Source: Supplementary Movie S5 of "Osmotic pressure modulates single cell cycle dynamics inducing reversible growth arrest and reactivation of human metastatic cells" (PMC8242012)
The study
The authors raise the osmotic pressure of the culture medium with 300 Da polyethylene glycol (PEG 300) and follow the cell cycle, nuclear growth and migration of single human breast cancer cells by time-lapse imaging.

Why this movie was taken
It follows one MDA-MB-231 cell carrying the FUCCI2 reporter (MDA-FUCCI2). Cells are in PEG+ medium (1.5% PEG 300, 380 mOsm/kg) for the first 90 h of imaging, having been seeded in it 24 h earlier; the medium is then replaced with standard medium (320 mOsm/kg), a period labelled "Reactivation". Single panel: phase contrast in grey with fluorescence overlaid. Red nuclei: mCherry-hCdt1, alone in G1. Green: mVenus-hGeminin, S/G2/M. The red circle and red line are drawn on and mark the tracked cell and its path; they are not fluorescence. Images every 30 min; the printed clock runs from 0 to 118 h. Scale bar 50 µm.

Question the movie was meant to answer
How do the movement and cell cycle reporter of the tracked cell behave before and after the medium change?

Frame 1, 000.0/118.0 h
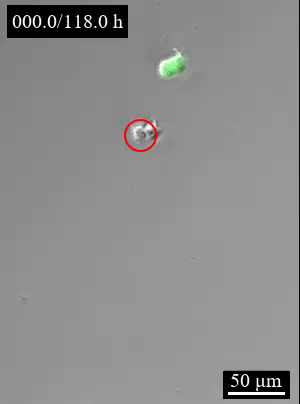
MDA-MB-231 is a motile, mesenchymal-like breast cancer line whose cells normally crawl singly by pushing out actin-rich protrusions and pulling up the rear. FUCCI2 reads their cell cycle through timed proteolysis: SCF-Skp2 destroys mCherry-hCdt1 once S phase begins, and APC/C destroys mVenus-hGeminin from late mitosis through G1. Raising osmolarity to 380 mOsm/kg with PEG 300 should draw water out of cells, crowding the cytoplasm and nucleus. The experiment asks whether a cell held this way keeps cycling and migrating, and whether returning it to 320 mOsm/kg changes either behaviour.

After 24 h in PEG+ medium, the tracked cell is compact and poorly spread, with a granular body, an irregular, refractile side and no broad lamella. It shows neither reporter clearly. Cells just out of mitosis are typically dark in FUCCI because Geminin is gone and Cdt1 has not yet built up, so early G1 is plausible; weak expression or a damaged cell would look similar, and one frame cannot separate these. Its neighbour is strongly mVenus-hGeminin positive, placing it in S/G2/M, so a day of hyperosmotic medium has not removed every cell from the post-G1 phases. Whether that neighbour is still progressing is unknown, and no movement can be judged yet.

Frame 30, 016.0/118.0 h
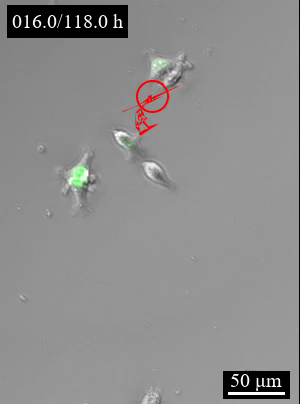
Neighbouring cells still cycle in 380 mOsm/kg medium. The bright mVenus-hGeminin neighbour has become two unlabelled cells by 2 h, so it very probably completed mitosis and APC/C destroyed Geminin. The compact tracked body has also become two separate unlabelled cells by 2 h, so at 0 h it was probably a pair of recently divided sisters. By 13-16 h, weak mVenus returns in the upper neighbour and then in one lower cell, suggesting APC/C-Cdh1 is switching off near S-phase entry. A strongly positive cell, bilobed by 16 h, has also come in from the side.

The tracked cell is alive, but its identity is not secure. At 7.5-8.5 h one of the new upper daughters crawls onto it and the two form a blebbing clump; by 9 h one of them lies beside the lower spindle and the other stays granular under the marker. Either could be the original cell. The followed cell shows no clear mCherry or mVenus, leaving its phase unresolved.

It moves fitfully at about 10 µm/h, with only about 30 µm net displacement by 13.5 h, probably because adhesions and polarity are short-lived. By 16 h it lies against the upper neighbour; the marker looks empty because it trails the cell.

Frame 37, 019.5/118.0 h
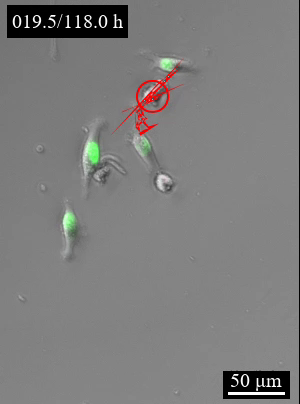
The tracked cell is alternating between weak attachment and retraction rather than migrating. It separates from the upper mVenus-positive neighbour, stretches into a spindle at 17 h, then rounds up by 17.5 h and stays compact and granular, ending almost where it lay at 15-15.5 h. The marker sits on the neighbour at 17 h because it shows where the cell was an hour earlier, and the thin spikes of the path are sharp corners of the drawn line, not journeys. It still shows no clear reporter.

The unlabelled lower cell likewise switches between spindle and sphere, sometimes within 30 min. Without Geminin or division this is not mitosis; unstable adhesions under cortical contraction are more likely.

Hyperosmotic medium does not impose this on every cell: an mVenus-positive spindle enters and travels at first about 50 µm/h. The upper neighbour brightens and elongates, consistent with Geminin accumulating in S phase. The cell I called bilobed has one oval nucleus, with an unlabelled granular body, probably another cell, against its side, and has not divided.

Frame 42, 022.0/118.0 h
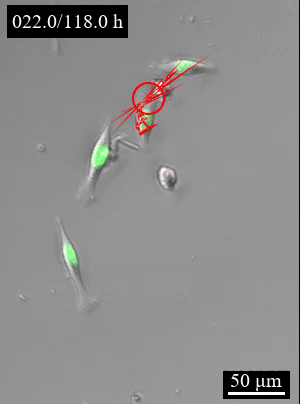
Cells in 380 mOsm/kg medium can still generate coordinated traction, but the tracked cell does not turn it into travel. It remains compact and granular until 21.5 h, apart from a short process at 20 h. By 22 h it has lengthened toward the upper mVenus-positive neighbour, a move the trailing marker does not yet show. Its phase remains unresolved.

The entering mVenus-positive spindle shows efficient crawling. It stretches for over an hour with its nucleus almost still, then its rear retracts about 35-40 µm and its nucleus advances about 20 µm within 30 min. Adhesion release and actomyosin contraction at the rear probably drive this.

The weakly mVenus-positive cell also shortens to an oval by 21.5 h and re-extends by 22 h without dividing, so such rounding is not confined to unlabelled cells. The round lower cell spreads only briefly at 20 h; its faint pinkish tint may be weak mCherry-hCdt1, making "unlabelled" too firm.

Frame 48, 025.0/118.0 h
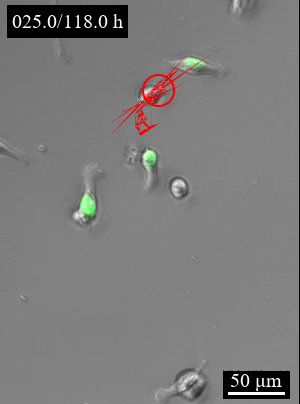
The tracked cell is still not migrating. It shortens again and stays compact and granular beside the upper mVenus-positive neighbour, with almost no net displacement and no clear reporter.

Motile neighbours in the same 380 mOsm/kg medium can swap front and rear. At 22-22.5 h the lowest mVenus-positive spindle narrows its former broad front and spreads a lamella at the opposite end, then travels back at about 55-60 µm/h, leaving by 25 h. Rho/Rac polarity has probably flipped. The brightest cell advances nearly 60 µm, rounds at 23.5 h, re-extends at both ends, then retracts its leading end by 25 h. Its nuclear mVenus persists throughout, so this is not mitosis. The granular material at its side is dragged along and partly parts from a thin process, suggesting an adherent fragment or damaged cell.

The round, faintly pink cell becomes lobed at 23-24.5 h, then smooth again, consistent with reversible blebbing; early damage remains possible.

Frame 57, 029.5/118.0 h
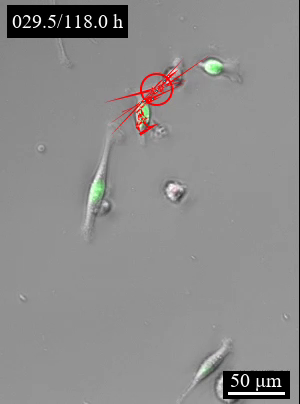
The tracked cell still lacks sustained migration and a clear reporter. It stays compact until 28.5 h, when the mVenus-positive upper neighbour lies against it. By 29.5 h the neighbour's nucleus has moved about 30 µm away, and the granular body lies some 20-25 µm closer to it. Crawling or dragging through adhesion could explain this.

The brightest neighbour advances about 75 µm by 27.5 h, then returns about 60 µm with a broad lamella at its former rear, another probable polarity switch. The granular body follows but changes sides, favouring passive attachment. The middle mVenus-positive cell stretches, then advances about 30 µm after 28.5 h; its side material alternates between a bent arm and a clump.

No mVenus-positive cell visibly divides. A lowermost spindle gains faint mVenus by 29.5 h, possibly early Geminin accumulation near S-phase entry. The faintly pink cell repeatedly blebs and smooths, favouring active cortical contraction over irreversible collapse so far.

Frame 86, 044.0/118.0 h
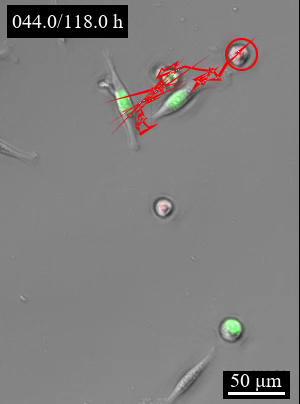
The tracked cell now probably reads as G1, and it can still crawl. Faint mCherry-hCdt1 is visible from about 31.5-33 h, with no mVenus; autofluorescence from a stressed cell remains possible. It lengthens briefly at 36-36.5 h against an mVenus-positive spindle, then rounds. At 41 h it is drawn out again with a long process ahead, and by 41.5 h it is a sphere about 35 µm farther on, while the spindle withdraws the opposite way, so towing alone is unlikely. It has moved about 70 µm since 29 h, then stops. The lower round cell keeps a similar tint. Poor spreading may help hold both in G1, since adhesion supports cyclin D1 induction in other cells.

The brightest neighbour loses more than half its mVenus between 29.5 and 32.5 h while still spread and undivided. A spindle very probably the same cell regains it from 36 to 44 h. Premature APC/C-Cdh1 activity is possible, as ER stress can trigger (PMC3335095).

The lowermost spindle brightens steadily, supporting Geminin accumulation in S phase, and rounds by 44 h with mVenus to one side. An upper cell stays round from 36 to 44 h with patchy mVenus and no visible division.

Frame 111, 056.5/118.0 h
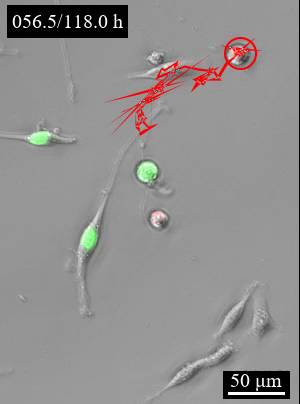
Hyperosmotic medium does not block mitotic exit here. The lower rounded mVenus-hGeminin cell gives way by 46 h to blebbing, unlabelled pieces and by 48 h to two spread cells, so it probably divided as APC/C destroyed Geminin. The upper long-rounded cell also loses mVenus by 45 h, then respreads into a spindle by 52.5 h, which argues against terminal damage. Only one spread cell emerges, and the granular sphere beside it was already there while mVenus was present, so mitotic slippage, a known outcome of prolonged mitosis (PMC6880427), is more likely than division. None of these cells shows clear mCherry by 56.5 h; Cdt1 reporter accumulation may be slow or weak.

One mVenus spindle becomes a sphere between 54.5 and 55.5 h, with mVenus filling most of the cell and thin fibres left on the substrate. This fits mitotic rounding after nuclear envelope breakdown, unlike earlier reversible rounding. Another probably crawls about 140 µm, trailing a long rear.

The tracked cell stays round and faintly mCherry-positive, blebbing briefly at 50.5 h. Its short strokes are jitter without net travel, consistent with a G1 hold, though damage remains possible.

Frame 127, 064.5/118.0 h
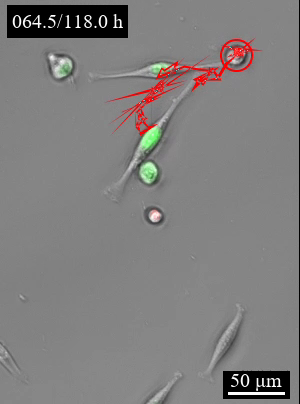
The tracked cell stays arrested: still round, faintly mCherry-hCdt1 positive and without mVenus, it only jitters in place for these 8 h. A G1 hold fits, but damage is not excluded. The similar lower cell blebs at 60.5-62 h, then becomes smooth and smaller, perhaps losing volume.

Cycling continues nearby but not smoothly. The mVenus-hGeminin sphere remains round and undivided throughout, far longer than a typical mitosis of about an hour, suggesting a checkpoint-held mitosis with APC/C restrained; a dying cell could look alike. The respread upper spindle regains mVenus, patchy at 57-58 h and clearer by 62-64.5 h, so it is probably entering S phase again. Its granular companion drifts off by about 58.5 h, as a loose fragment would. A weakly mVenus-positive spindle enters by 62 h and contracts into a granular body by 63.5 h.

The long mVenus spindle's tail stays anchored, and between 60.5 and 62 h the nucleus moves about 90 µm back toward it, a probable polarity reversal. The unlabelled lower cells contract by 58 h and then respread, without division.

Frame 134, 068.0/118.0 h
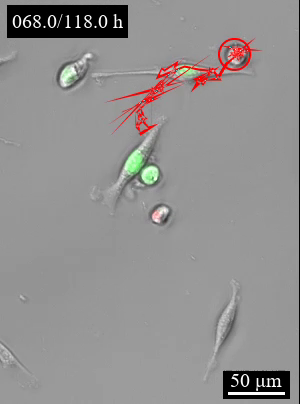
The tracked cell remains stalled. It is still round and faintly mCherry-hCdt1 positive, without mVenus, and only jitters even as the upper mVenus-positive spindle moves its nucleus about 25 µm nearer and extends a process beside it. That fits a G1 hold, with damage still possible. The similar lower cell becomes lobed and larger from 65 h, its tint confined to one side, so its earlier smaller size was not lasting volume loss.

The brightest mVenus-hGeminin spindle shows stored tension: its nucleus drifts about 20 µm toward the tracked cell by 66.5 h, then the long upper process retracts about 55 µm within 30 min. The nucleus recoils with it, the body rounds at 67 h and re-extends by 67.5 h without dividing. Adhesion rupture under actomyosin pull is probable.

The mVenus sphere beside it has now stayed undivided for 11.5 h, and small bright spots appear by 67 h. Prolonged mitotic arrest remains possible, but degeneration is becoming harder to dismiss. The contracted, granular mVenus cell extends a lumpy process from 66.5 h, so it remains mechanically active.

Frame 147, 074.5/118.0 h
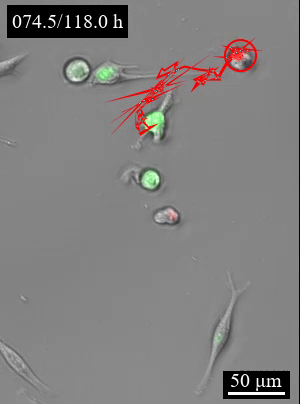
Cell-cycle progress continues around a stalled tracked cell. The lower spindle, dark until about 70 h, gains faint nuclear mVenus-hGeminin by 72.5-74.5 h, probably as APC/C-Cdh1 switches off near S-phase entry. If it was one of the two cells born by 48 h, its G1 lasted about a day in 380 mOsm/kg. The tracked cell keeps its faint mCherry-hCdt1 and gains no net distance. At 72 h, as the adjoining upper spindle turns away, it is pulled about 10 µm into an elongated shape, and it is round and back in place by 72.5 h. It is therefore coupled to its neighbour and elastic, but this does not separate a G1 hold from damage.

The contracted mVenus cell rounds by 70 h, and a weak signal fills its sphere by 74.5 h. Mitotic rounding after envelope breakdown is possible, but it has not divided.

The upper spindle reverses after 71.5 h, crawls about 80 µm in 2 h and halts against that sphere. The brightest spindle's nucleus shuttles between two anchored ends until the lower process retracts about 65 µm by 74.5 h. The mVenus sphere, undivided for 18 h, stays behind with a ragged flap, so it was tethered rather than carried.

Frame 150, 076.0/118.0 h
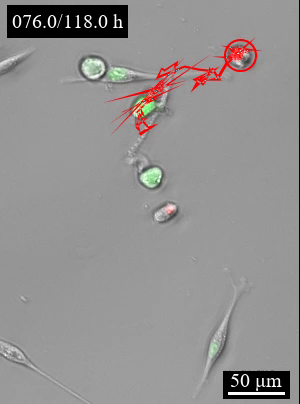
The mVenus-hGeminin sphere is still mechanically active after 19.5 h without dividing. Its flap stretches on a stalk at 75 h, folds in by 75.5 h and reaches out again by 76 h, while its body becomes angular and slightly larger. That weakens degeneration and corrects my purely passive "tether" reading. It may be starting to respread, but persistent mVenus gives no sign of APC/C-driven mitotic exit.

The brightest neighbour rounds up at 75 h, throws out a large bleb at 75.5 h that is gone by 76 h, and then elongates, meeting that flap. Transient cortical pressure, not division, fits this.

The upper spindle extends at both ends, and the paler mVenus sphere shifts about 14 µm alongside it, probably dragged by contact. The lower spindle's nuclear mVenus strengthens modestly, supporting S-phase entry. The tracked cell stays round, faintly mCherry-hCdt1 positive and stationary, even with the spindle's process close by.

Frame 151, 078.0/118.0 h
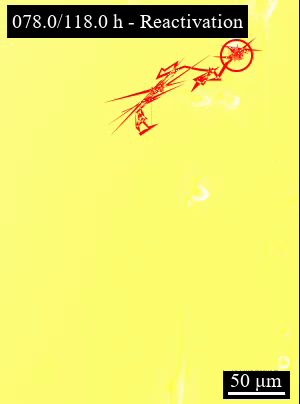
The cells are now being returned from 380 to 320 mOsm/kg: the "Reactivation" label is present by 78 h on the printed clock, earlier than the 90 h stated. Lower external osmolarity should draw water into cells and nuclei within minutes, relieving crowding. In other mammalian cells, volume-regulated ion channels then release solute and partly reverse such swelling. Neither step can be confirmed here.

Both reporter channels are saturated even over cell-free substrate, so this frame cannot show mCherry-hCdt1 and mVenus-hGeminin overlapping at G1/S. Disturbed illumination during the medium exchange is the likely cause.

The few pale outlines, including two granular patches and a spindle-like streak, do not line up with the cells at 76 h. The field may have shifted, or cells may have moved. The marker stays near its earlier place, but no tracked cell can be identified within it. Because that cell was round and probably weakly attached, the exchange could have dislodged it, so its identity needs rechecking when contrast returns.

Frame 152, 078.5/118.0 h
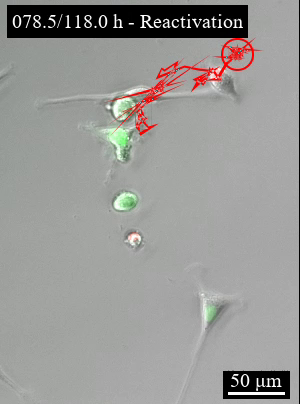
The cells have come through the medium exchange without obvious mass lysis or loss of reporter identity: mVenus-hGeminin cells remain positive, and none shows clear reporter overlap. That supports reading the saturation at 78 h as an illumination fault. APC/C-driven Geminin destruction is not evident; a cell cycle response to 320 mOsm/kg would probably need hours. Any osmotic swelling could already have been partly reversed, and it cannot be measured across the unreadable frame.

The tracked cell was not dislodged. Fixed debris shows that the whole field is displaced about 28 µm from 76 h, and the granular, pointed body without clear mVenus, 25-30 µm from the marker, lies within a few micrometres of where the tracked cell should be. It is very probably the same cell, changed from a sphere to a pointed shape, so it appears to be starting to spread. The drawn path hides most of any mCherry-hCdt1 there, so a cell-cycle response cannot be claimed.

Attachment survives elsewhere. The upper spindle still spans roughly 150 µm, a strongly mVenus-positive cell is spread and angular, and the lower spindle holds a broad front with a long tail. A small lower round cell keeps its mCherry tint and remains unspread.

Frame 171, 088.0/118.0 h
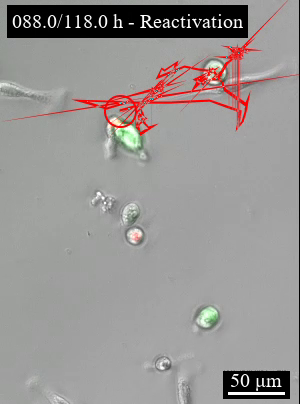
The tracked cell resumes movement within about 2 h of the return to 320 mOsm/kg, while still in G1. It shows clear mCherry-hCdt1 and no mVenus at 79.5 h, shifts about 25 µm by 80 h, stretches out by 81.5 h and rounds by 83 h. It then swings about 115 µm to one side in 1.5 h, comes back about 70 µm by 86 h, and lies elongated against the bright mVenus cell by 88 h. Its mean speed is near 37 µm/h, against less than 7 µm/h over the last 30 h in PEG+. At 83-84 h an mVenus sphere moves the same way beside it, so towing is possible, but by 84.5 h the sphere has sprung back about 95 µm while the tracked cell goes on another 50 µm. This argues against terminal damage; relieved crowding may restore adhesion and protrusion, though fresh medium could contribute.

Recovery is uneven. The lower mCherry cell stays round. The oval mVenus cell breaks up at 79.5-80 h into granular fragments and one body that keeps weak mVenus, suggesting partial death or a failed division. The brightest cell rounds for about 7 h, then elongates undivided. The lower spindle is round and brighter by 88 h, possibly entering mitosis.

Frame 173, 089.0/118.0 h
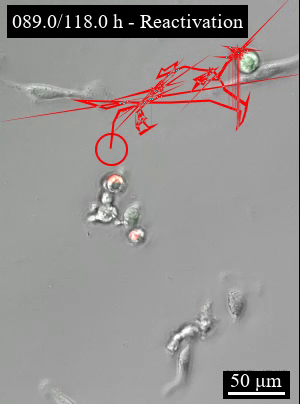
Two mVenus-hGeminin cells lose their reporter within an hour, probably by exiting mitosis as APC/C destroys Geminin. The lower one is a sphere filled with mVenus at 88.5 h, fitting mitosis after envelope breakdown; by 89 h contorted, blebbing, unlabelled bodies lie at its site, much like the division near 46 h. The bright cell beside the tracked one loses mVenus by 88.5 h, leaving similar knobbly bodies, so the elongation I called "undivided" may have been anaphase onset after a prolonged mitosis. Death with leakage of reporter is possible for both until the bodies respread.

The tracked cell remains in G1, mCherry-hCdt1 positive, but rounds up while moving about 50 µm toward the lower round mCherry cell. The knobbly bodies move the same way in contact with it, so it may be partly towed rather than crawling. The marker follows this direction but trails the cell by about 30 µm.

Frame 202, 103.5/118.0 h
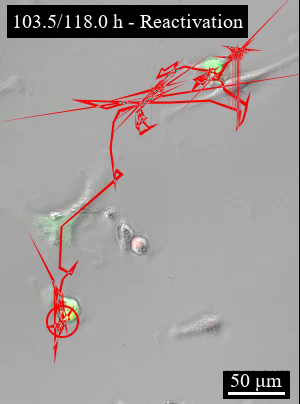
The tracked cell has very probably left G1 about 12 h after the return to 320 mOsm/kg. Its nucleus begins to carry mVenus-hGeminin together with mCherry-hCdt1 at 90-90.5 h, the G1/S overlap, because APC/C-Cdh1 has switched off before Skp2 clears Cdt1. By 91.5 h it lies roughly 90 µm away, clear of its neighbours, so towing cannot account for this move. Relative to mVenus, mCherry falls to about half by 101.5 h and is weak by 103.5 h, fitting S-phase entry, though some 11 h of overlap suggests a slow one. Relieved crowding may have restored spreading and growth signals; fresh medium could contribute.

Motility continues: after another 30-35 µm by 94 h it shuttles at about 34 µm/h, gaining little net distance.

Respreading argues against wholesale death of the knobbly bodies. The upper group yields one broad, unlabelled cell and small spheres, suggesting failed cytokinesis or slippage; it regains mVenus by 101 h. The lower group gives way to spindles. The weakly mVenus body left at 80 h loses its signal after 88.5 h and spreads into a spindle by 98 h, so that cell survived without an evident sister. The lower mCherry cell remains round in G1, so release is not universal.

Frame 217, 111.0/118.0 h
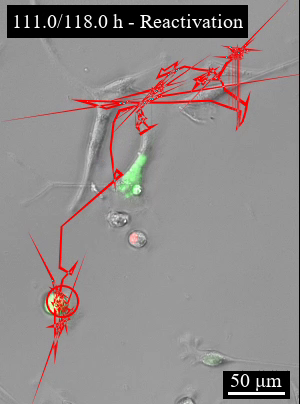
The tracked cell is past G1 and losing its motility. It stays compact and mVenus-hGeminin positive; yellowish signal at 107-109 h lies mostly beside the drawn path, and when much of the cell is clear of it at 109.5 h mVenus dominates. Most mCherry-hCdt1 has therefore probably been cleared, fitting S phase or later. It shuttles locally at about 18 µm/h, ending only about 15 µm away.

The upper mVenus cell is a filled sphere at 105 h and unlabelled, blebbing bodies at 106 h; spread spindles follow by 108.5-111 h, so it probably divided as APC/C destroyed Geminin.

The broad cell travels nearly 80 µm, retracting and leaving thin strands. Its mVenus brightens into lobes, consistent with a multilobed or multinucleate cell after failed cytokinesis; Geminin accumulation probably contributes, though compaction also concentrates signal. The lower mCherry cell remains round and unreleased.

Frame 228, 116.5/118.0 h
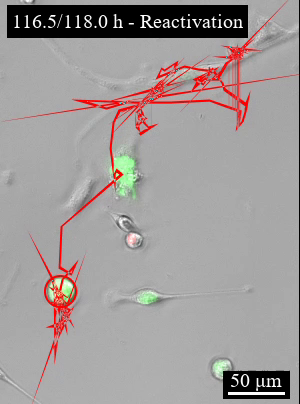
The tracked cell remains committed past G1 but neither divides nor migrates. It stays round, shifts only about 10-15 µm, and is almost motionless from 114 h. Where it clears the drawn path after 114 h, mVenus-hGeminin dominates. Its exact phase, S, G2 or prolonged mitosis, cannot be told.

The large mVenus cell spreads a broad lamella and retracts its long tail by 115.5 h, then narrows. Its signal separates into many persistent lobes without division, strengthening the case for a multinucleate or fragmented nucleus after failed cytokinesis.

The lower spindle rounds at 113 h, re-extends, then crawls about 60 µm in 2 h trailing a long rear. Its nuclear mVenus brightens, fitting S-phase progression. Another mVenus spindle becomes a filled sphere between 115.5 and 116.5 h, possibly entering mitosis.

The mCherry-hCdt1 cell stays round, while the unlabelled body touching it extends a pointed process, so that body is alive.

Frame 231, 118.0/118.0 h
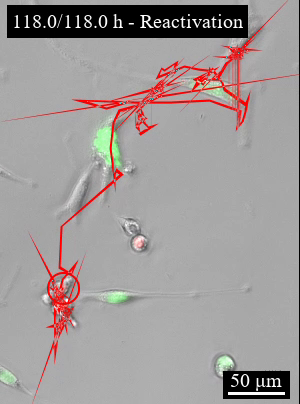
The tracked cell has probably just left mitosis, about 40 h after the return to 320 mOsm/kg. It is still a round, mVenus-hGeminin-positive cell at 117 h. At 117.5 h it bulges beyond its marker with mVenus remaining, and by 118 h only unlabelled, knobbly bodies lie there, spread over about 40 µm. Loss of Geminin with blebbing fits APC/C activation at anaphase and cytokinesis, as in neighbours that later respread. Death with reporter leakage is not excluded, because the movie ends before daughters can be counted or seen to attach. If it divided, S/G2/M took roughly 27 h from the first double-positive frames. Reactivation restored cycling, and motility that lasted about a day before the cell rounded and stopped.

The lower mVenus spindle crawls nearly 30 µm toward these bodies with its rear still anchored. The multilobed cell advances about 25 µm, leaving retraction strands. The corner sphere remains mVenus-positive and undivided, and the mCherry-hCdt1 cell is still round in G1, so recovery is cell-specific.

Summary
MDA-MB-231 cells couple adhesion and contraction to crawl, while FUCCI2 reads the cycle through timed destruction of hCdt1 and hGeminin. In PEG+ medium the tracked cell attached weakly, switching between spindle and compact shapes. Faint mCherry-hCdt1 appeared by about 31.5-33 h. After a last 35 µm step at 41-41.5 h it stayed round, faintly mCherry-positive and without net travel to 76 h. This was probably a G1 hold. Neighbours in the same medium crawled, reversed polarity, accumulated Geminin and probably divided (near 0-2 h and 46 h), although some stayed round with mVenus for many hours.

The medium change was labelled by 78 h. The cell was still in place but pointed at 78.5 h, elongated by 81.5 h and then travelled widely. Both reporters overlapped from 90-90.5 h (G1/S). It shuttled over a small area until about 111 h, then became a motionless mVenus sphere. By 118 h mVenus was gone and only knobbly bodies remained, consistent with mitotic exit, though death is possible.

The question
Largely answered for this one cell. Before the change, it moved fitfully at about 10-18 µm/h until 41.5 h, then made no net progress for over 30 h, with mCherry-hCdt1 and no mVenus. Afterwards it averaged about 37-39 µm/h to 93.5 h, including 115 µm in 1.5 h at 83-84.5 h and roughly 90 µm between 89 and 91.5 h. It still shuttled at about 34 µm/h to 103.5 h, slowing to near rest by 114 h. It passed from mCherry alone (79-89 h) through overlap (from 90 h, mCherry weak by 103.5 h) to mVenus, then lost mVenus (118 h). Movement recovered within about 2 h and cycle re-entry followed some 10 h later.

Limits are a collision at 7.5-9 h that makes the early identity uncertain, the unreadable 78 h frame, possible towing at 83-84 h, path overlay on the nucleus, and a printed switch earlier than the stated 90 h. The marker trails the cell by 1 h before the change and 0.5 h after it, and the long thin spikes of the path are drawn corners rather than movement. One cell without a medium-exchange control cannot separate lower osmolarity from fresh medium.

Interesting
Release from arrest was cell-specific. The lower round mCherry-hCdt1 cell never spread or left G1 in 40 h of standard medium, whereas the tracked cell spread and moved before its reporter changed. Adhesion may gate G1 exit. Moderate-to-low confidence; test by blocking or forcing spreading on micropatterns during the switch, with p27 and CDK2 reporters and a viability dye.

Several cells left an mVenus-positive state without an obvious division. One lost and regained mVenus while spread (29.5-44 h), one respread as a single cell after about 10 h round, one stayed a sphere for about 20 h in PEG+ before breaking up into fragments and one surviving body, and a large cell became multilobed after apparently failing to divide. High osmolarity may disturb spindle function, cytokinesis or APC/C timing. The reporter losses and long rounding are clear, but slippage is moderate-to-low confidence; test with H2B and tubulin imaging, plus a checkpoint (Mps1) inhibitor.

Spindle-shaped neighbours repeatedly shuttled their nuclei between anchored ends and recoiled when a tail let go. PEG may stabilise adhesions or alter polarity switching, but these cells may do this normally. The motion is certain, a PEG effect unproven; compare reversal rates in standard medium, with paxillin imaging and ROCK inhibition.

